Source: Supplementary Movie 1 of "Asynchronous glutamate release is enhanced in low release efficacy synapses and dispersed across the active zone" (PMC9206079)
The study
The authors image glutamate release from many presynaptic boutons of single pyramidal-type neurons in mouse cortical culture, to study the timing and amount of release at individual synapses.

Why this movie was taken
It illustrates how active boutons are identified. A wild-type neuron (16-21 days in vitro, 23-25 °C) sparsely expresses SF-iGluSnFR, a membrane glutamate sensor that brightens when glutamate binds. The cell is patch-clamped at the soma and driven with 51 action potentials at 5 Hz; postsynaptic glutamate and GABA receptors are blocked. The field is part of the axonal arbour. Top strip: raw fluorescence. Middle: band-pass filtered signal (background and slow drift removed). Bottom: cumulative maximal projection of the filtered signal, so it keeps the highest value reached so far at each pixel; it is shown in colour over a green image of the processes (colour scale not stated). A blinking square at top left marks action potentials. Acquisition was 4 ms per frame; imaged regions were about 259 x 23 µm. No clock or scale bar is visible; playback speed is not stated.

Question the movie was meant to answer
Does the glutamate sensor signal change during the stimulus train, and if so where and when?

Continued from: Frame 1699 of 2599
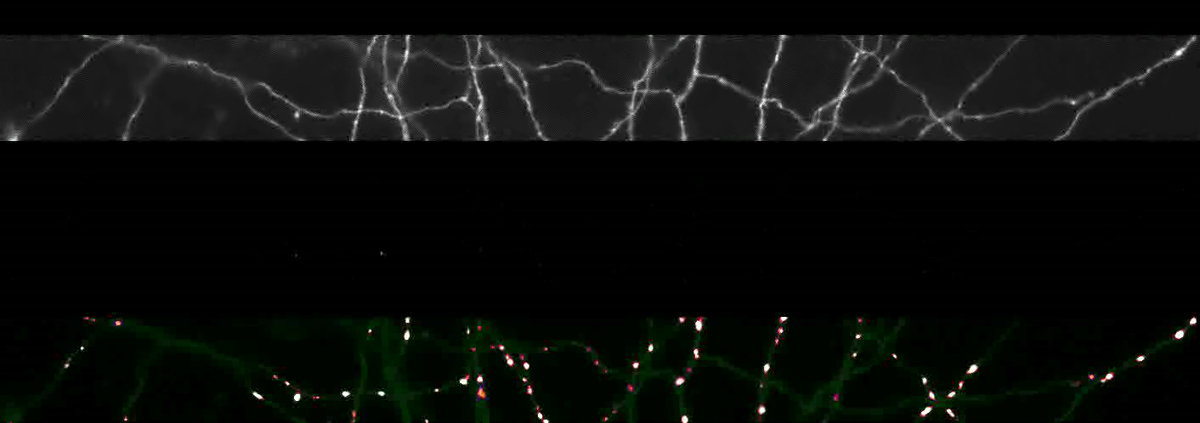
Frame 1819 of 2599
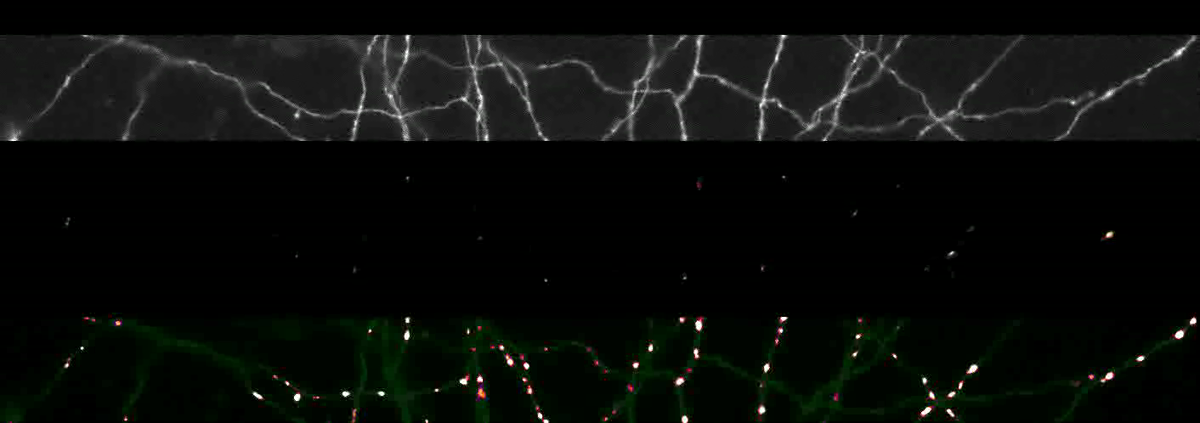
Boutons release on three more spikes, the 35th to the 37th, still locked to 5 Hz at about 7.3 s. The spike marker lights at about frames 1711, 1761 and 1811 with the filtered signal nearly dark, and each wave peaks within about 5-10 frames. Frames near 1721 and 1821 fall roughly 40 ms after their spikes, whereas 1781, about 80 ms after its own, shows mostly fading responses, so its weakness does not show depression.

Neighbouring boutons again take turns. The oblique-branch bouton is strong on the first two of these spikes, brightening in raw fluorescence too, but faint on the third, when a neighbour nearer the crossing is brighter. A distant-axon bouton that ignores the first two spikes gives the strongest response to the third, also visible in raw fluorescence. Another near that axon's end still stands out at 1781 and is gone by 1800. It had responded very strongly by 1766 and then declined steadily, so one large release explains it better than a late fusion.

Transmission at single sites thus swings from nothing to near maximum between successive spikes, while the total response of the arbour changes little.

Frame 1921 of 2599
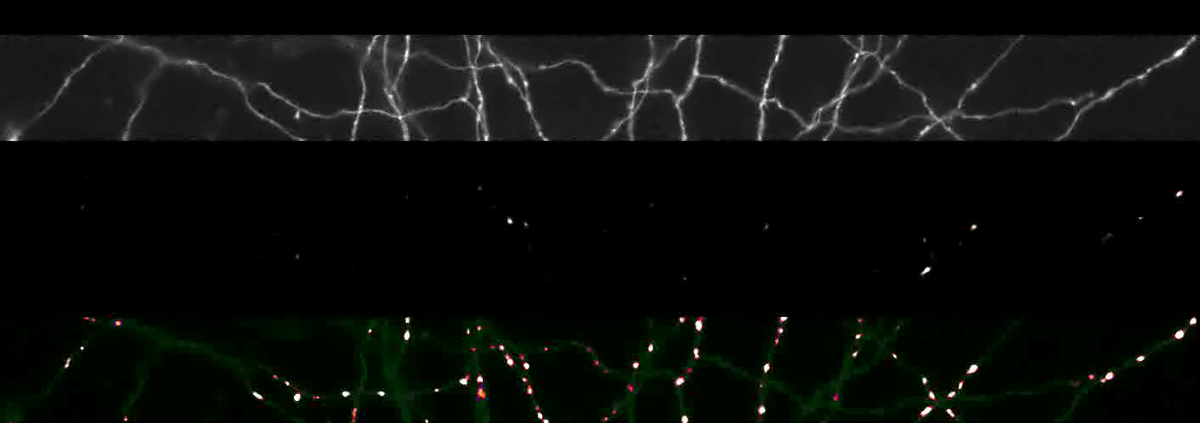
Boutons release on two more spikes, the 38th and 39th, in waves at about frames 1866 and 1916, so transmission remains locked to 5 Hz at about 7.7 s. Extrapolating from the marked spikes, frames 1871 and 1921 lie roughly 45 ms after theirs. The filtered signal is nearly dark at 1887 and 1904, so little release persists between them.

The distant-axon bouton that led at 1821 fades by 1831, brightens again at 1836, in raw fluorescence too, and is gone by 1853. That rebound, about 100 ms after the spike, suggests a second fusion rather than slow loss of glutamate. Its weaker answers to the two new spikes could reflect brief depletion or chance. A bouton farther along that axon fires on both spikes, so conduction is intact there. At 1856, just before the 38th spike, a bouton high on a steep branch shines almost alone, probably by delayed or spontaneous fusion.

At the branch crossing, the oblique-branch bouton and the lower outer one respond more weakly to the first spike than to the second, when they brighten in raw fluorescence, while the large upper-edge bouton does the reverse. Variation in vesicle number or size could produce such graded responses. The cumulative map gains no obvious site.

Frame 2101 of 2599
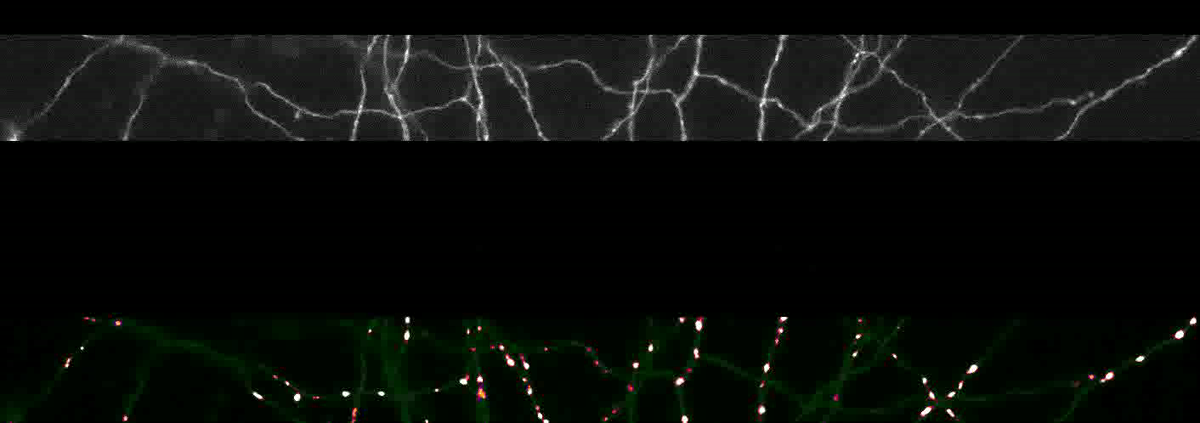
Boutons release on three more spikes, the 40th to the 42nd, so transmission persists to roughly 8.4 s, in waves peaking near frames 1966, 2016 and 2066. The first engages only about eight sites and the others eleven or more, so again there is fluctuation without decline. Frame 2011, under 10 ms after its spike, catches the quickest sites, whereas 2071, about 50 ms after, shows a different, already fading set.

The far-junction bouton and one high on a steep branch lead at 2011, but central boutons lead at 2071. A distant-axon bouton answers both. The oblique-branch bouton, strong on the 39th spike, fails on the 40th, answers modestly by 2016 and fails again on the 42nd. This fits chance failure or brief depletion at that site.

At 1951 a single bouton near the spur shines although it was dark at 1921. About 165 ms after the spike, and just before the next, this is probably delayed or spontaneous fusion. A steep-branch bouton behaves similarly at 1976-1981, about 70 ms after the 40th spike, so not all of the faint signal there is decay. Frame 2101 is dark, as expected just before a spike, and the cumulative map gains no obvious new site.

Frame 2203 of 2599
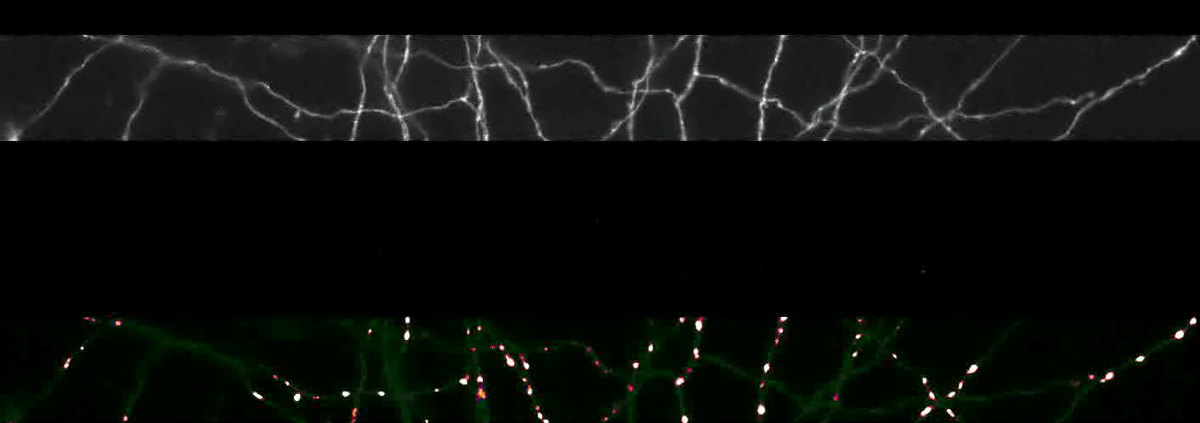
Boutons release on two more spikes, the 43rd and 44th, in waves peaking near frames 2116 and 2163, so transmission is still locked to 5 Hz at about 8.8 s. Frame 2118 falls about 30-40 ms after its spike and 2171 about 50 ms after, but the two waves differ at their own peaks too, so sampling does not create the change.

On one central steep branch, an upper bouton gives a very large response to the first spike, brightening in raw fluorescence too, and a lower one answers weakly. On the second spike the upper one is weak, while the thin branch's far-junction bouton and one low on another steep branch take over. The oblique-branch bouton answers both. Chance failure or brief depletion fits the large responder's lapse; its signal is gone by 2141, well before the next spike.

Release also comes late. A bouton near the end of the distant axon brightens again at 2141, about 130 ms after the spike. The far-junction bouton fades to 2176, then jumps again at 2181, about 90 ms after its spike, and shines almost alone with one fading neighbour. These rebounds indicate second, delayed fusions. At 2201 the lower outer bouton at the crossing glows weakly, perhaps from another such event. The cumulative map gains no obvious site.

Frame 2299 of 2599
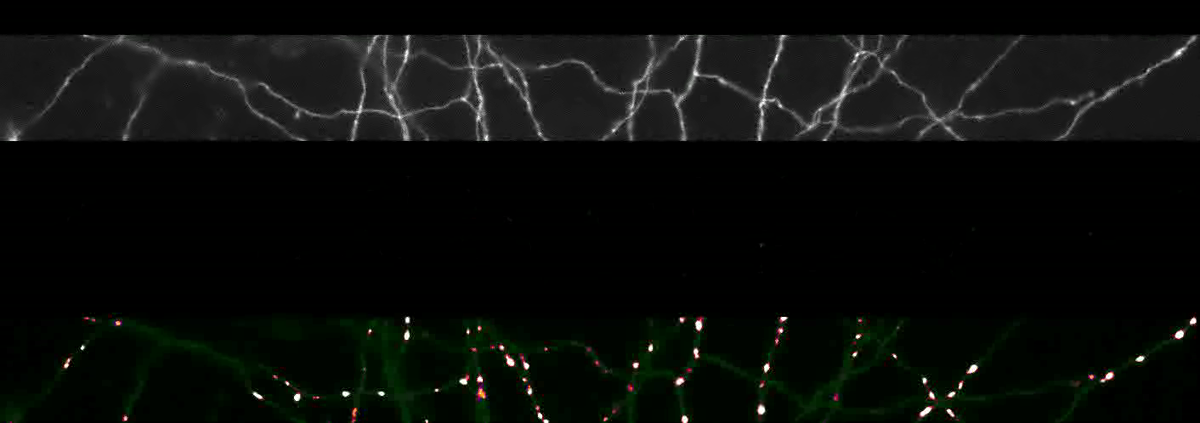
Boutons release on two more spikes, the 45th and 46th, so transmission is still locked to 5 Hz at about 9.2 s. The waves peak near frames 2214 and 2266; frame 2221 is about 50 ms after its spike and 2266 about 35 ms.

At the branch crossing, the lower outer bouton is the strongest responder to the first spike, while the oblique-branch bouton is weaker; on the second they swap roles. The lower outer bouton had glowed weakly just before its spike, at about 2201. If that was late or spontaneous fusion, it left enough ready vesicles for a strong response 50 ms later, and its faint answer to the next spike could reflect brief depletion or chance.

Elsewhere, one thin-branch and one central bouton lead in the first wave, which is of ordinary strength at its peak. The second contains about as many sites, but almost all are faint, making it among the weakest of the train so far. One weak wave directly after an ordinary one fits chance, or brief depletion after release at several sites, better than progressive depression. By 2299 the arbour is nearly silent, and the cumulative map gains at most a very weak site.

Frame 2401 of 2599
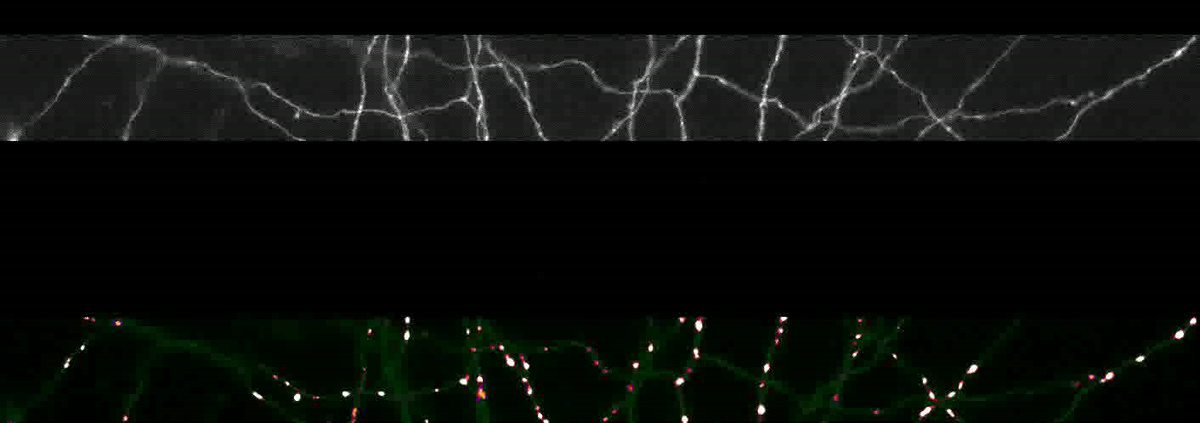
Boutons release on two more spikes, about the 47th and 48th, so transmission is still locked to 5 Hz at about 9.6 s. Frames 2316 and 2367 both fall roughly 35-40 ms after their spikes.

The large upper-edge bouton dominates at 2316, is nearly dark by 2333, and answers again, less strongly, at 2367. It can therefore still release on consecutive spikes this late in the train. The thin branch's spur is dark at 2316 but flashes at 2367, brightening in raw fluorescence too, while different distant-axon boutons lead on each spike. About 14 or 15 sites answer each spike, no fewer than early in the train, so the arbour shows no overall depression even though many individual sites are silent.

At 2333, about 100 ms after the spike, the far-junction bouton shines almost alone, having answered that spike modestly and faded, and is dark by 2350. Its new rise while others fade favours delayed or spontaneous fusion over lingering sensor signal. The cumulative map gains at most a very weak site.

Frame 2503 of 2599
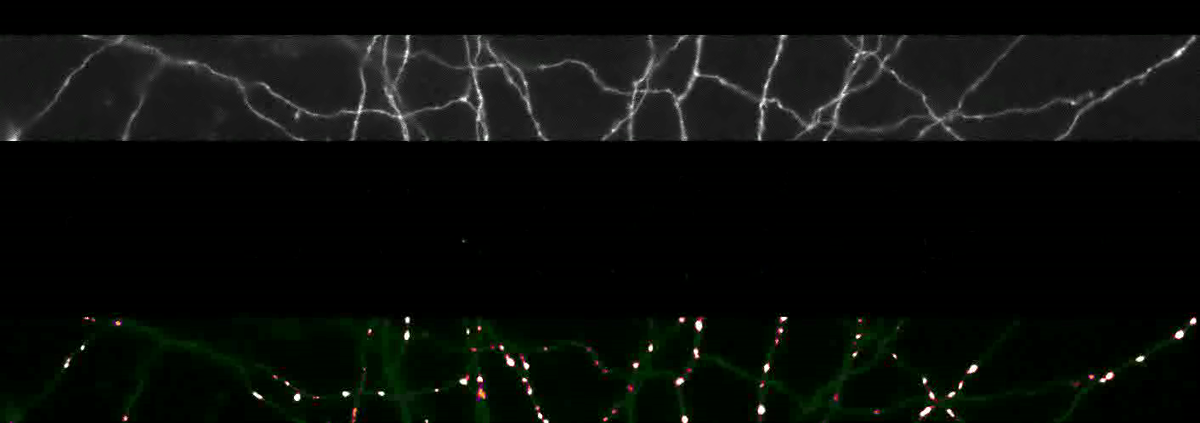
Boutons release on two more spikes, about the 49th and 50th, so transmission is still locked to 5 Hz at about 10 s. The spike marker lights at frames 2406 and 2456, each followed by a bright wave within 20 ms. Frame 2418 is roughly 40-50 ms after its spike, but 2471 is 60 ms after, when responses are already decaying.

At 2418 the oblique-branch and lower outer crossing boutons respond strongly, brightening in raw fluorescence too, so strong release remains possible this late. On the second spike both are silent and a neighbour at the crossing fires instead. Even at its peak this second wave is weaker, with about nine sites, which fits chance failure or brief depletion after the strong wave before it.

The thin branch's far-junction bouton fires on the second spike, has almost faded by 2486, then brightens again at 2496, about 160 ms after the spike and just before the next. This rebound favours delayed or spontaneous fusion. The same bouton shone late at 2333, so it may be prone to such release, though two events cannot establish that. The cumulative map gains at most a very weak new site.

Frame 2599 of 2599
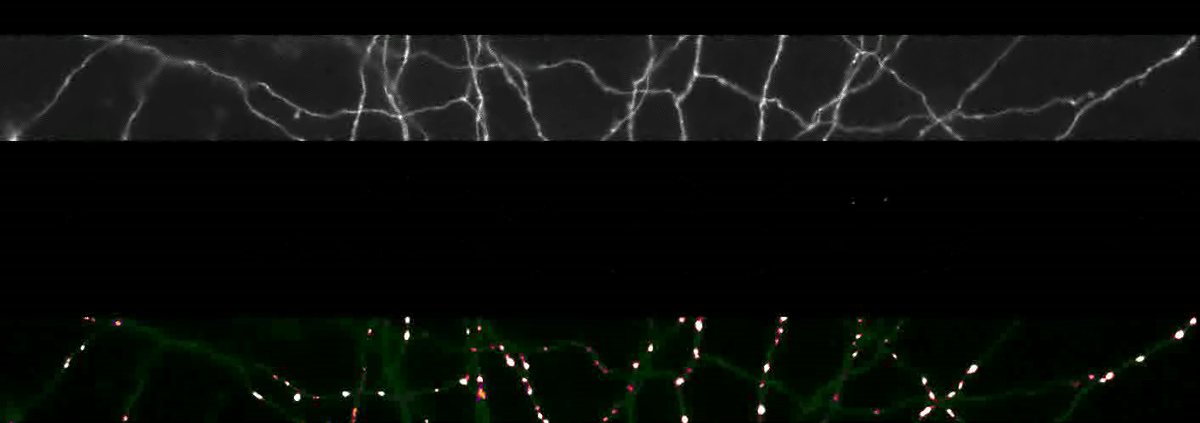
Boutons release strongly on the 51st and last spike, at about frame 2506 (10 s), then fall largely silent as the train ends. The wave peaks at 2511 with about twelve sites and is one of the largest of the train; frame 2521, some 60 ms after the spike, already shows it decaying, led by a central steep-branch bouton and one near the distant axon's end. A 52nd spike would fall near 2555, yet no wave appears, so the synchronous release throughout was driven by the spikes.

A few boutons keep releasing late. One on the distant axon brightens at 2526-2531 and the large upper-edge bouton at 2536, about 100-120 ms after the spike, although both were dark or very faint before. The central bouton fades by 2541 but is bright again at 2551, about 180 ms after the spike, which indicates a second fusion. The oblique-branch bouton glows near 2566, and two faint neighbouring sites light at about 2591, 340 ms after the spike. Residual calcium could drive delayed fusion; spontaneous fusion remains possible, especially for the last.

The cumulative map gains only a very weak site. The sensor signal thus changes at scattered boutons after every spike, while the axon between them stays dark and different boutons answer each time.

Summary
Each somatic spike travels through the axonal arbour and opens presynaptic calcium channels. As known from other work, the calcium rise triggers vesicle fusion within milliseconds. SF-iGluSnFR on the axon surface reports the released glutamate. Boutons answer in near-synchronous waves from about 0.1 s (frame 26) to the last spike at about 10 s (frame 2511). All 51 waves are present, about 49.6 frames (0.2 s) apart. A response is bright within 20 ms of the spike marker and decays in raw fluorescence with a time constant near 70 ms. That decay reflects the sensor: glutamate in the cleft changes 2-3 orders of magnitude faster (PMC9576736). Roughly 8 to 20 of about 68 detected sites answer each spike, a different subset each time. Successes at different boutons are uncorrelated on average, so failure probably arises at fusion rather than conduction, as uncorrelated failures of neighbouring hippocampal boutons also suggest (PMC9576736). The summed response is as large in the last ten waves as in the first ten, so the arbour shows no net depression at 5 Hz. Most detectable sites had released by 3.1 s (frame 775); a few weak ones appeared later, for example at 1021.

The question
Yes. The sensor signal rises briefly at scattered boutons after every spike, while the axonal membrane between them stays nearly dark. The spike marker, seen at 371, 421, 471, 1066, 1116, 1711, 1761, 1811, 2406 and 2456, fixes the timing: each time the filtered signal is dark or nearly dark at the marker and bright in the next sampled frame. No wave appears near 2555, where a 52nd spike would fall, supporting spike-driven release. Sites differ greatly: the oblique-branch bouton answers about three quarters of the spikes, about 22 sites answer ten or more, and some 20 answer only once or twice. Samples 20 ms apart do not resolve millisecond timing, and the bright spots are partly saturated on the display, so amounts are only relative. The cumulative map keeps maxima, so it shows where release occurred, not how often.

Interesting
1. Single boutons brighten outside the waves (741, 791, 1201, 1951, 2181, 2331, 2551). About 55 such rises came 60 ms or more after a spike, against about 660 early ones. Several are rebounds at boutons that had just answered. This probably reflects delayed, residual-calcium-driven fusion or spontaneous fusion; with almost no rest period recorded, the movie cannot separate them. Compare rates in a long unstimulated recording, then load EGTA, which selectively suppresses asynchronous release at some synapses (PMC6379310).

2. Thin-branch neighbours appear to take turns: the spur fires at 876 and 1667, the far-junction bouton at 776 and 1567. Over all 51 spikes, however, these two fire together (12), singly (10 and 15) or not at all (14) as often as chance predicts, so there is no sign of true alternation. Image axonal voltage to exclude conduction failure directly.

3. Responses at one bouton vary greatly: the oblique-branch bouton is strong at 1916, dark on the next spike and strong at 2416. This could mean variable vesicle number, vesicle content or brief depletion. Across the more active boutons, a large response lowers the chance of a response to the next spike by roughly 0.1, in raw fluorescence too, which hints at brief depletion or refractoriness; residual sensor signal may contribute. Lower external calcium and analyse amplitudes for quantal steps; use paired spikes at varied intervals to measure recovery.

